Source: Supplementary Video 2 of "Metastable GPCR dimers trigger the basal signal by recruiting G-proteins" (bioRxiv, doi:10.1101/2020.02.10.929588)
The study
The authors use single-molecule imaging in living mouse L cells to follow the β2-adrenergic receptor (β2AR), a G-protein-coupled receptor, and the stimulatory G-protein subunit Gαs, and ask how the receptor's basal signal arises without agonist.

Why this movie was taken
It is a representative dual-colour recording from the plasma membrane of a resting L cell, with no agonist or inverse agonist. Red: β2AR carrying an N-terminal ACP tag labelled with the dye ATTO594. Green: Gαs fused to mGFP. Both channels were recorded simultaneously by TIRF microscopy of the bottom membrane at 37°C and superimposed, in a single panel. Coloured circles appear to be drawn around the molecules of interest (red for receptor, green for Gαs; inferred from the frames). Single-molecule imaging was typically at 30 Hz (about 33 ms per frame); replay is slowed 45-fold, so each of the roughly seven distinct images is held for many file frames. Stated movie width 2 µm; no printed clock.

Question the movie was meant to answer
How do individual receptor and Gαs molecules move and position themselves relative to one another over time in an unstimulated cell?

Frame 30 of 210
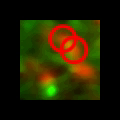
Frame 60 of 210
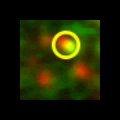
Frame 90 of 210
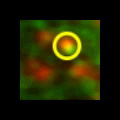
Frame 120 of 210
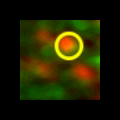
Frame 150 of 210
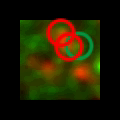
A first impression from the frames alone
An unmarked receptor is present only while the two tracked receptors are scored as one. Seen: a dim β2AR spot with no counterpart in frame 30 appears in frame 60, persists in frames 90 and 120, and is gone in frame 150. These are the same images in which one marker replaces two. A single receptor could step about 0.4 µm out and about 0.45 µm back, which would leave one β2AR with Gαs rather than a dimer. The dimer reading also needs a long parting step of about 0.4 µm for one receptor. Inference: either reading implies at least one jump well above the roughly 0.12 µm expected per image at 0.1 µm²/s. That could be a hop between membrane compartments, a track swap, or the chance arrival and bleaching of a third receptor.

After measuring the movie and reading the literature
Overlay circles partly hide a nearby receptor
In this one recording, a receptor that seems to appear only while two tracked receptors are counted as a pair was clearly already there one image earlier and probably still there one image later, partly hidden by the drawn circles, so no long jump is needed.

What cannot be settled comes first: these display images cannot count dyes or tell one red receptor from another, and a model with two smeared receptors fits the image after the event better than one with three round ones. Everything below concerns one event in seven images.

The first reader noticed a faint receptor that seems to exist only in the three images where two tracked β2AR are replaced by one yellow circle, and asked whether one of the pair had stepped aside. It would matter, because a dimer meeting Gαs might really be a monomer.

The spot is real in all three images, steady in brightness and about half a micrometre from the shared spot. Its absence beforehand is not real. In the image before, the first red circle crosses its position, and receptor signal spills beyond the circle's left rim. Fits that ignore circle pixels place it there in 12 of 12 settings, and so does the rival two-spot model. Drawn circles plus compression never created such a spot in 24 trials, and it was recovered in 24 of 24 when present; the real exposed spot was recovered under borrowed circle masks in 6 of 6.

Its absence afterwards is doubtful. Three-spot fits find it in 12 of 12 settings, dimmer, but the rim signal is only slightly raised and the two-spot model does better, with a broad spot near the same place. A forced third spot also appears, at unstable positions, in the last image. I hold its persistence into frame 150 as probable, not shown.

The reader inferred at least one long jump. With the hidden position restored, all 14 linked steps are 0.01-0.20 µm, in keeping with diffusion of about 0.2 µm²/s. The links are inferred, but even the two-receptor rival needs no 0.4 µm hop, because the spot was already in place.

The dimer itself remains open. Video 1's receptor, labelled a monomer, also brightens in its yellow images, so brightness does not prove two molecules, and colocalisation here means within 220 nm. The possibility that the unmarked spot is one of the tracked receptors, about one in five, would weaken this particular illustration, not the statistics.

The paper does not mention this neighbour, corrects statistically for chance encounters and shows partner exchange elsewhere. The same method's known 220 nm ambiguity is set out for D2R. The finding is best filed as an overlay artefact, with no new biology.

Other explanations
(1) Two receptors only: C is itself a tracked receptor that never joined, and the other is one elongated (blurred) spot; Gαs would then meet a monomer. For: the elliptical fits. Against: they need widths up to the allowed 10 px where isolated spots measure about 5-6.5; the frame-30 second spot carries about three times C's integrated signal (computed); circle 1 in frame 30 lies about 0.28 µm from C. Even here C is continuous and no 0.4 µm jump is needed. About 20%.
(2) The reader's out-and-back jump of about 0.4 µm. Against: C is already in place in frame 30. About 4%.
(3) A third receptor arriving at 60 and bleaching by 150. Arrival at 60 contradicted by frame 30; loss by 150 less firmly excluded. ATTO594 bleach lifetime 7.2 s. About 6%.
(4) Circle-edge colour bleed. Against: 0/24 false hits with rendered, compressed circles. About 3%.
(5) A compartment hop: not needed by any fitted step. About 2%.

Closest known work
Nearest: PMC5913388 (passages read): D2R tracked by a near-identical method, 220 nm criterion, incidental lifetime 19 ms. Same chance-approach problem; different receptor; passages read do not discuss overlay-hidden neighbours.
PMC4643199 (passages read): chance and true GPCR association are hard to separate; uses two-colour referenced controls.
PMC6307816 (passages read): β2AR; colocalisation is necessary, not sufficient; quotes mobile diffusion of about 0.2 µm²/s (I compute rms about 0.16 µm per 33 ms).
PMC5907143 (abstract only): linking errors at high speed relative to density.
Left as new: only the note that this one illustrative movie has a partly hidden neighbour. No new biology.

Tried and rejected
First wide fit returned nothing. Frame-30 fits with fewer restarts scattered (IQR 8.9 px); with more restarts 12/12 agreed. Intensity as a dye count rejected: values clip near 250 and Video 1's monomer also brightens in its yellow images (inner red p95 186 before, 205-255 during; one pre-event image was already 250). Shape fits inside the yellow circle hit bounds in 2 of 3 images and failed on C, so elongation of the shared spot in frame 60 is not claimed. A fit-free test in frame 150 was inconclusive in the real image. Elliptical two-spot fits, run to challenge my reading, did as well or better in 3 of 4 images; I therefore lowered the three-receptor claim. Local maxima on circles were ignored as circle pixels.

